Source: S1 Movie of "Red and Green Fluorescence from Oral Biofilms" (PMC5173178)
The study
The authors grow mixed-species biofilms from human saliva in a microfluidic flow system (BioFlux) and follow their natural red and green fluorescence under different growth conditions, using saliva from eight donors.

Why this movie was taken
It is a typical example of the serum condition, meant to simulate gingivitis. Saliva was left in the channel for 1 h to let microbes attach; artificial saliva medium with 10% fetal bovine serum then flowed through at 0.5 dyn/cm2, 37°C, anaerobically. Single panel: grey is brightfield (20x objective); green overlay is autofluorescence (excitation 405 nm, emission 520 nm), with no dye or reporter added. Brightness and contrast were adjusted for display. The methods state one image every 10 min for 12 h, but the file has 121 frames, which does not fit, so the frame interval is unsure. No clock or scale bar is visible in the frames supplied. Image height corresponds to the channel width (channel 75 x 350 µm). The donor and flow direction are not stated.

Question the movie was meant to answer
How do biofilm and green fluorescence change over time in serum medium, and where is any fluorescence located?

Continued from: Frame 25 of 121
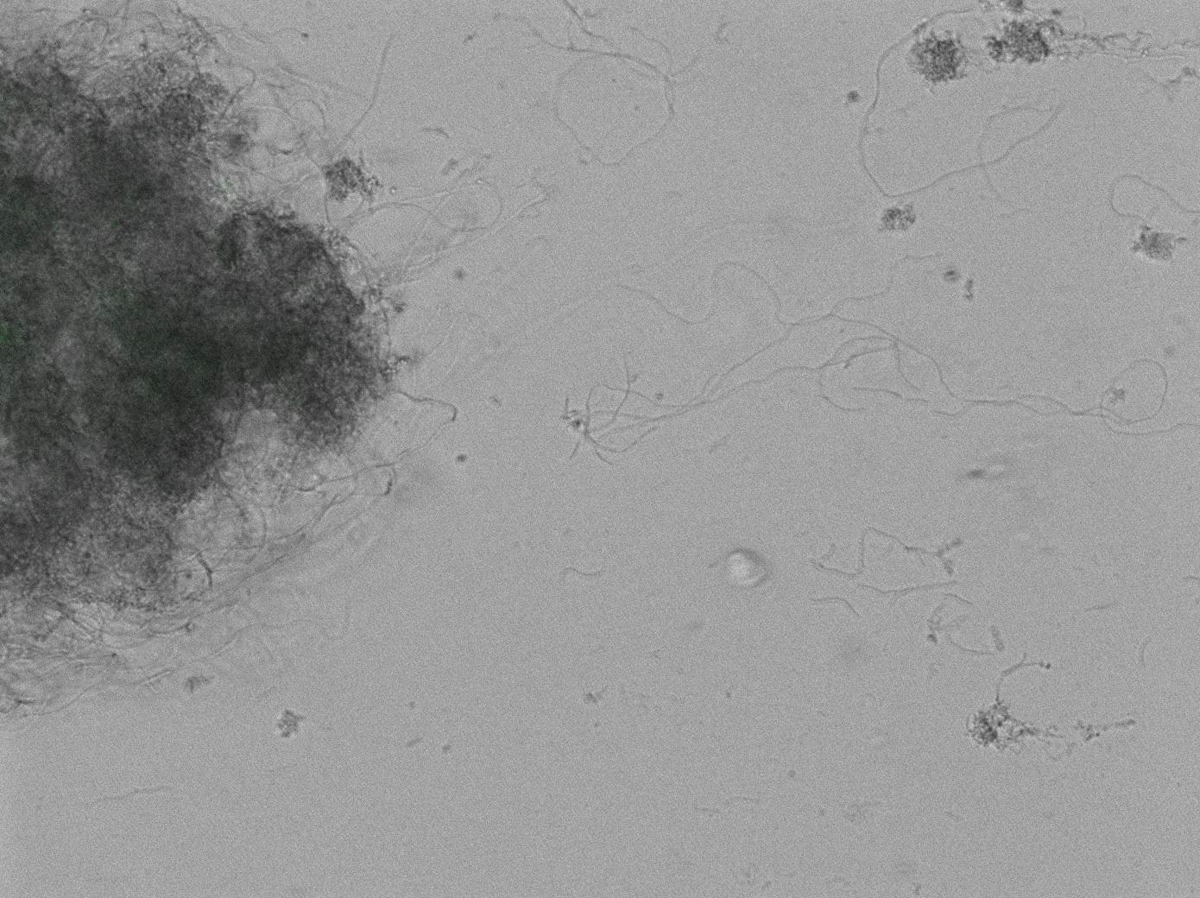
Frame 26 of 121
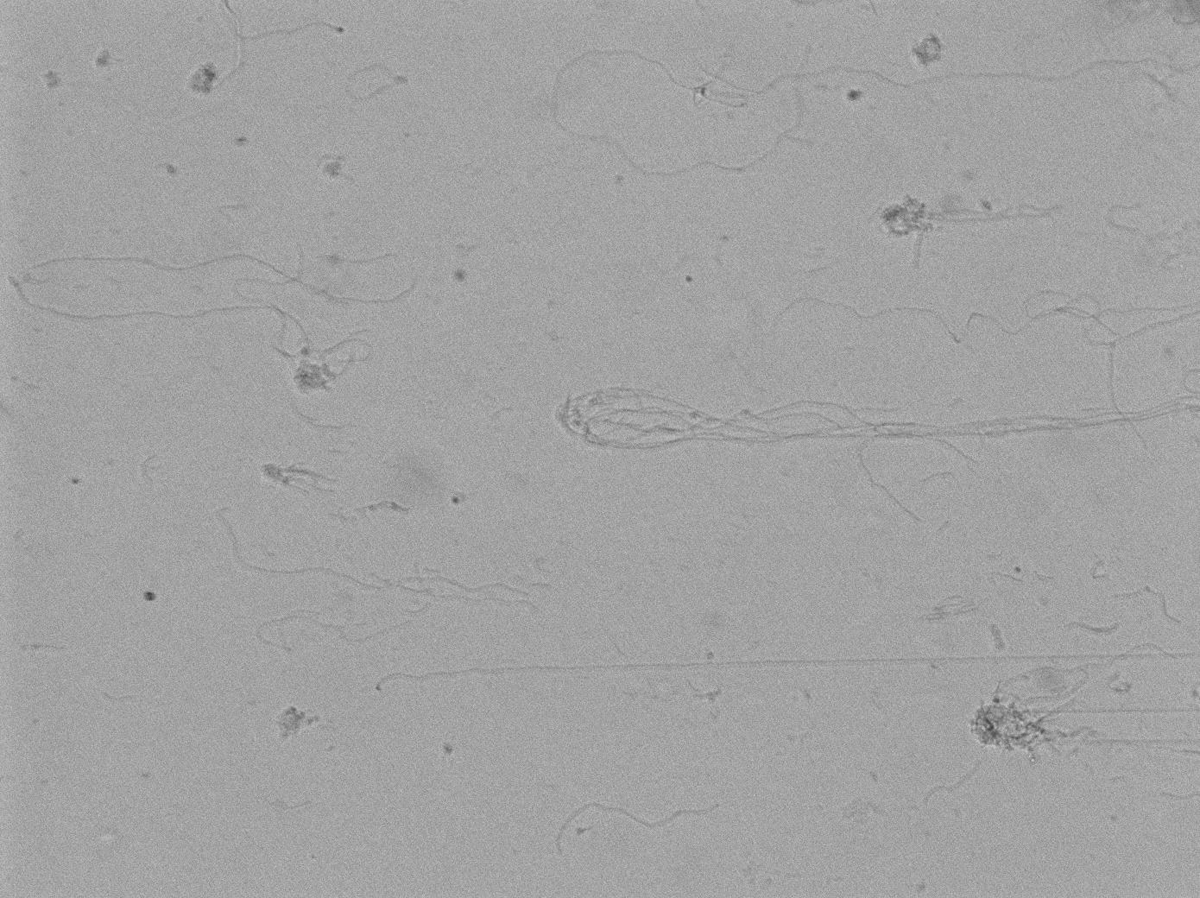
The biofilm sloughs again: the second giant raft has gone within one frame step, probably because drag overwhelmed its few attachments. Two downstream clumps, one at the raft's margin and the refractile body have gone too, and another large downstream clump has shrunk to a small remnant on the same spot, perhaps scraped as the raft passed.

Attachment points outlast the mass. Besides that remnant, several small clumps outside the raft keep their positions, and the filament fan remains rooted at the same anchor. That fan is now a thicker, looped bundle pulled out along the channel, much faster than division could explain. The anchor probably combed strands from the departing raft, though drifting filaments could also have snagged. Elsewhere, hairpin filaments hang from their upstream bends with both arms trailing, as expected of strands caught mid-length.

The wide downstream curls have mostly given way to straighter, flow-aligned strands, supporting the idea that the raft had disturbed local flow. No 520 nm signal is evident, so the haze again leaves with the thick mass, while the remaining anchors and strands could catch the next arrivals.

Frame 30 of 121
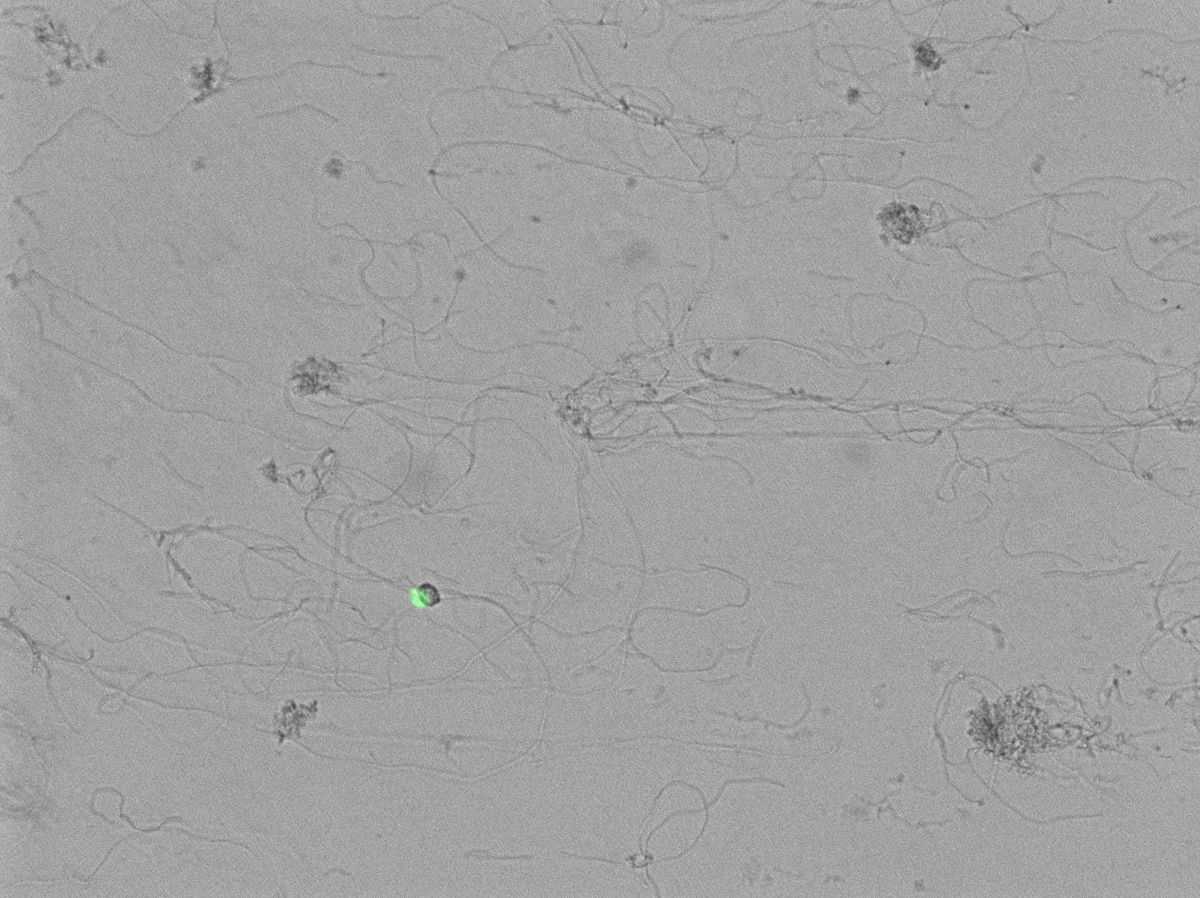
With no giant raft captured in these frames, the biofilm rebuilds from its surviving anchors. Several fixed clumps become broader and denser step by step, the largest downstream one most clearly. Gradual gain at several separate sites fits cells dividing in place, with trapped fragments probably adding some. Some small attached specks barely change, so growth is uneven; they may be slow-growing cells or inert material.

Filaments turn over faster than the clumps. The long straight strand is lost in the first step, while others arrive or lengthen until a loose web crosses the channel by the end. The combed bundle opens and then tangles at its still-fixed anchor. More strands now curve across the flow, probably because they are tethered at several points, although locally slower flow could contribute. Such a web could snag the next raft.

A refractile body about 10 µm across appears among the filaments only in the last frame, already bright at 520 nm. Its abrupt arrival again favours captured cargo, possibly a host cell or yeast, since the growing clumps and filaments show no signal.

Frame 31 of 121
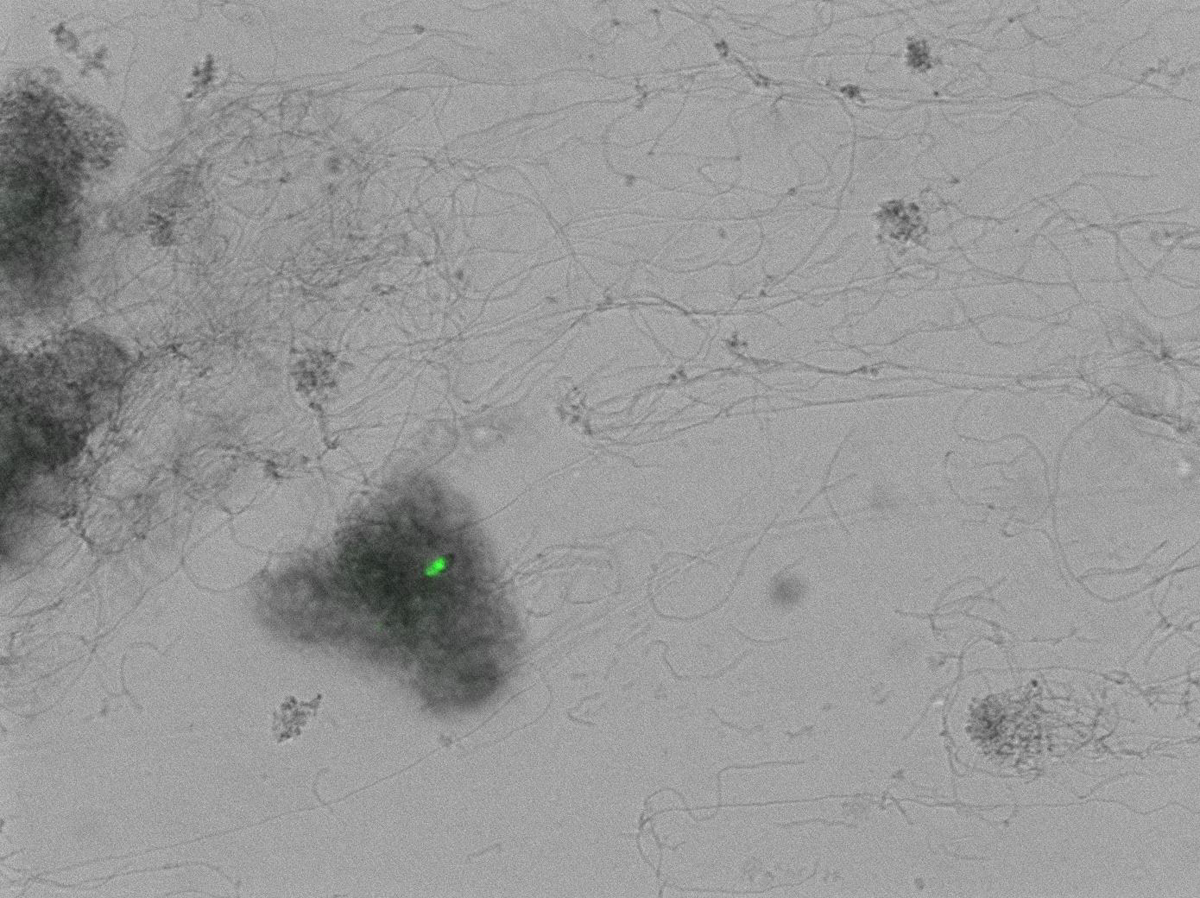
The biofilm enters another capture phase: a compact, three-lobed aggregate appears mid-channel within one frame step, while two larger masses enter from upstream. Their arrival is far too abrupt for growth. The mid-channel aggregate is blurred while the clumps and filaments around it are sharp, so it probably hangs above the floor, though it could be drifting past.

The fixed clumps and the root of the filament bundle hold their positions, again showing that these anchors outlast the filaments. A denser web now drapes between the upstream masses and nearby anchors, which could mean it is tethering or slowing them. Farther along, the bundle is pulled straighter, and much of the loose web around the aggregate has gone, perhaps swept up by it.

Faint 520 nm haze returns in the darkest parts of all three masses, but not in the aggregate's paler arm, again fitting a weak signal that accumulates with depth. A bright spot with a dark-rimmed body beside it lies about 14 µm from the earlier refractile body's position. It is sharp within the blurred aggregate, so it is probably that body, nudged but still near the floor; newly delivered cargo remains possible.

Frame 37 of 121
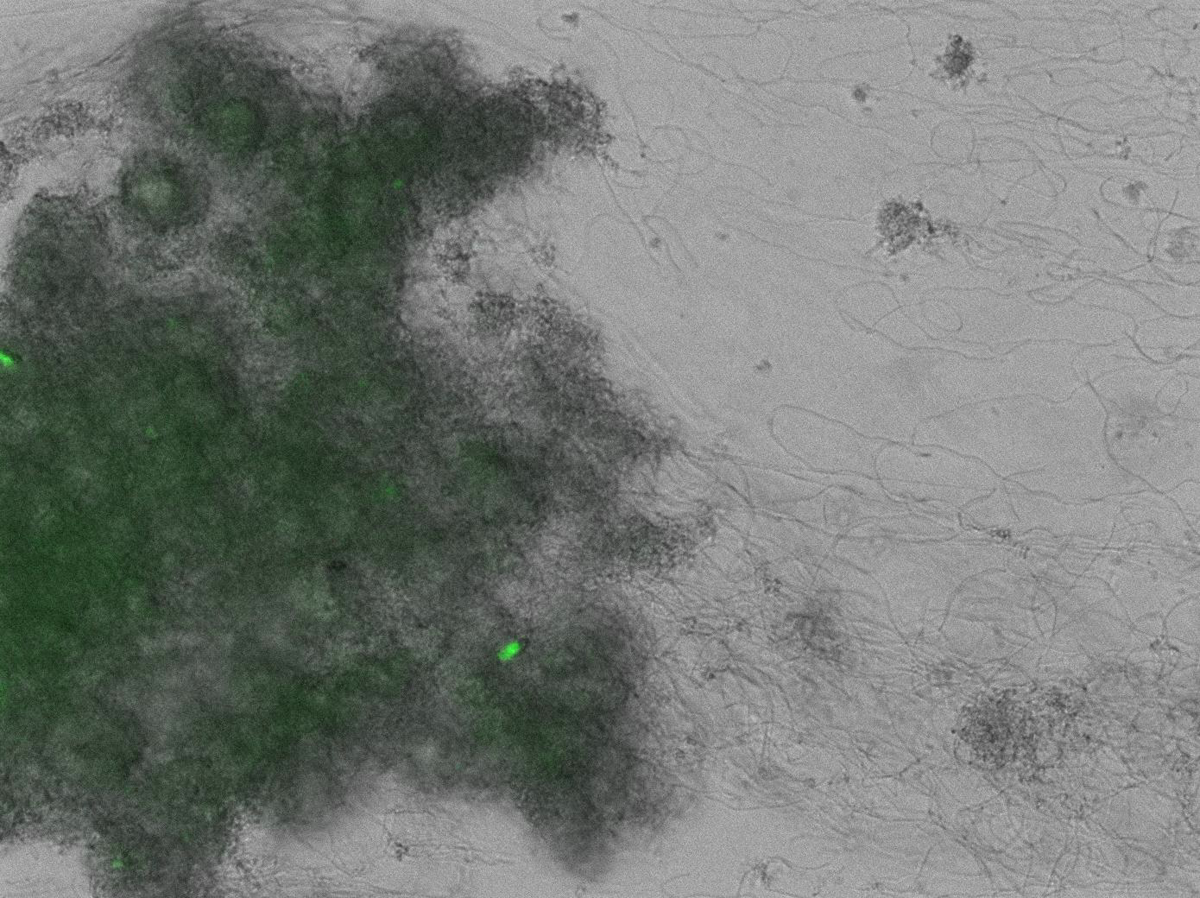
The biofilm now holds a giant raft instead of losing it at once. The raft creeps in over several frames, and a dark particle embedded in it slows sharply once the raft has merged with the three-lobed aggregate. One lobe of that aggregate advances about 80 µm in shrinking steps, from nearly 30 µm at first to about 2 µm, so the aggregate was braked here rather than drifting past. Filaments run from the raft's front to the downstream web and fixed clumps, so many tethers probably share the drag that tore earlier rafts loose. An arm also extends along one side of the channel, leaving clearer pockets, perhaps where flow still passes.

The 520 nm haze deepens in the upstream core even after the outline has nearly stabilised, while the thin filaments and outlying clumps stay dark. Incoming mass alone no longer explains this well: growth, packing in depth or fluorophore accumulation, possibly flavins, could contribute. The bright body is dragged the same way but only about half as far as the aggregate's lobe, so it is coupled loosely, probably near the floor, rather than fixed inside as cargo.

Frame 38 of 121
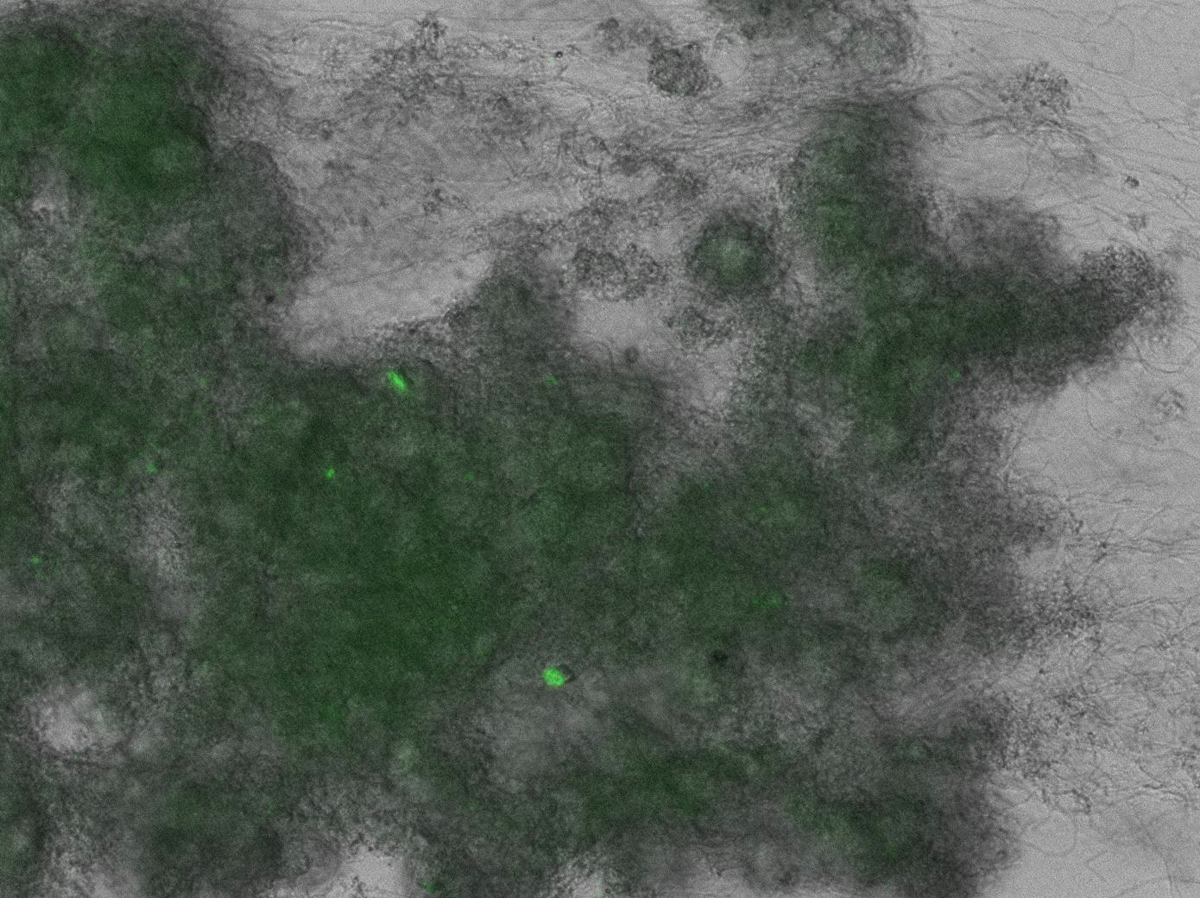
The raft yields: the mass that had stalled is now forced downstream in one frame step, but it deforms instead of washing out whole. Its embedded dark particle and a bright spot in the core move about 155 µm, while a rounded lobe and the side arm move over 200 µm, so the network stretches and shears internally. This fits a viscoelastic tangle whose tethers slipped or broke, probably as accumulating mass raised drag. Earlier I read the raft as held; that hold was temporary.

More biofilm follows from upstream, beside a clearer lane of stretched filaments where the arm has pulled ahead. The downstream clumps in its path are buried or swept up, as they are no longer visible at their fixed sites.

The 520 nm haze travels with the dense core and also marks the following mass, so the fluorophore appears to be retained by cells or matrix. The bright body that lay in the three-lobed aggregate probably stays behind: a body of the same look sits only about 20 µm from its last position and is now overtaken by the dark particle. It is therefore probably held near the channel floor, although new cargo cannot be excluded.

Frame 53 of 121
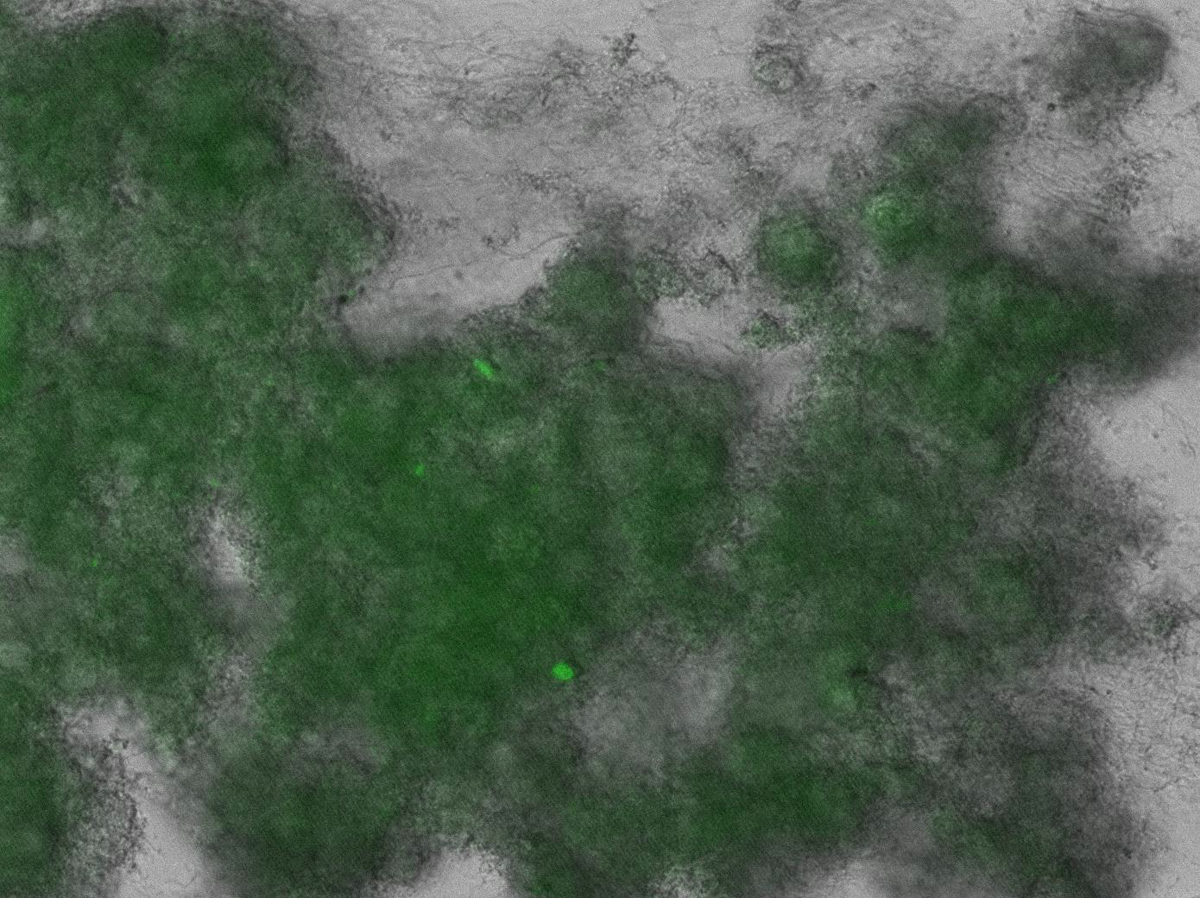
The raft slips once more and then jams. Its core, tracked by two embedded fluorescent spots, moves about 35 µm downstream early in this interval, and the dark particle moves about 55 µm, so the network still shears internally. From then on, outline and landmarks barely move, probably because filaments have re-tethered or the raft wedges across the 75 µm-deep channel. Openings persist through it, perhaps as flow paths. A blurred clump appears beside the leading arm late on, so small pieces still shift.

The bright body shifts only about 3 µm while the core slides past it, which supports attachment near the channel surface.

The 520 nm haze in the core stays almost level for about ten frames after the jam, then rises by about a third, with a similar late rise in two rounded clumps. A delayed rise in a nearly stationary mass favours fluorophore production, accumulation or growth in depth over new arrivals. An embedded bright spot fades over the same frames, so a brighter lamp cannot explain it; bleaching, defocus or burial may explain the fading. In other bacteria, flavin-linked green autofluorescence rises under lethal stress [PMC6092379], so starvation or death in the blocked mass is as plausible as growth. The leading arm is dense yet nearly haze-free, so thickness alone does not set the signal; composition or metabolic state probably matters.

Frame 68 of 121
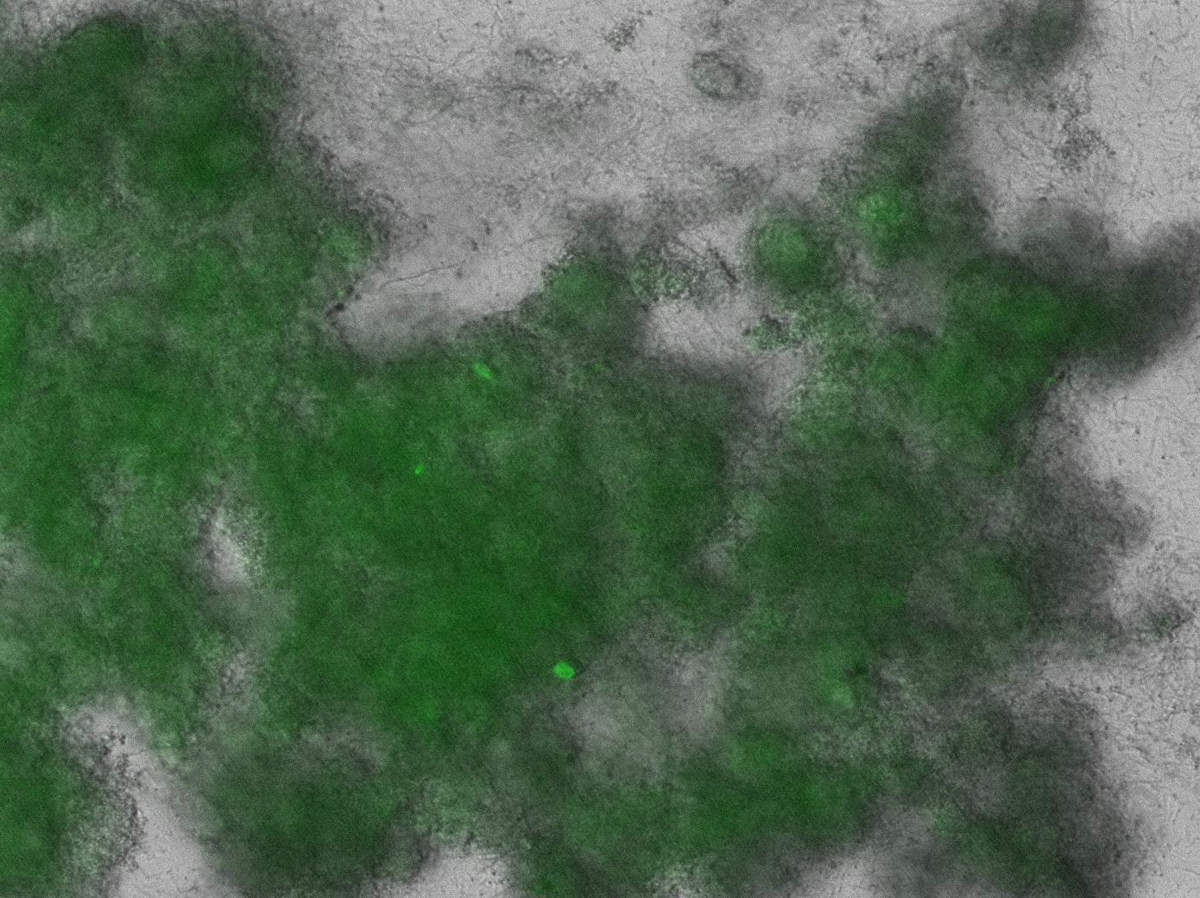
The raft stays jammed while the material beside it appears to relax. Its embedded fluorescent spots and dark particle barely move, yet two clumps in the open lane and a granular patch near the leading arm drift about 17–30 µm upstream over the whole interval, against the inferred flow. The arm's side lobe moves about 6 µm and the two rounded clumps about 2 µm the same way. Drag alone cannot do this. Stretched filaments are probably recoiling because the plug has reduced local flow, although backflow or contraction of the tangle could also contribute. Loose aligned strands thin out near the arm, leaving mostly short, curved filaments on the clear floor, which fits weaker shear there.

The 520 nm haze in the core strengthens by about 40%, much of it in a short burst around frames 59–61. A surface-held bright body brightens by less than a fifth in that burst, so uneven illumination explains only part of it. The upstream mass and rounded clumps brighten too. With little new mass arriving, this again favours fluorophore production or accumulation, or growth in depth. The arm's tip and much of the downstream front remain nearly dark, so cells in those regions probably differ in composition or metabolic state.

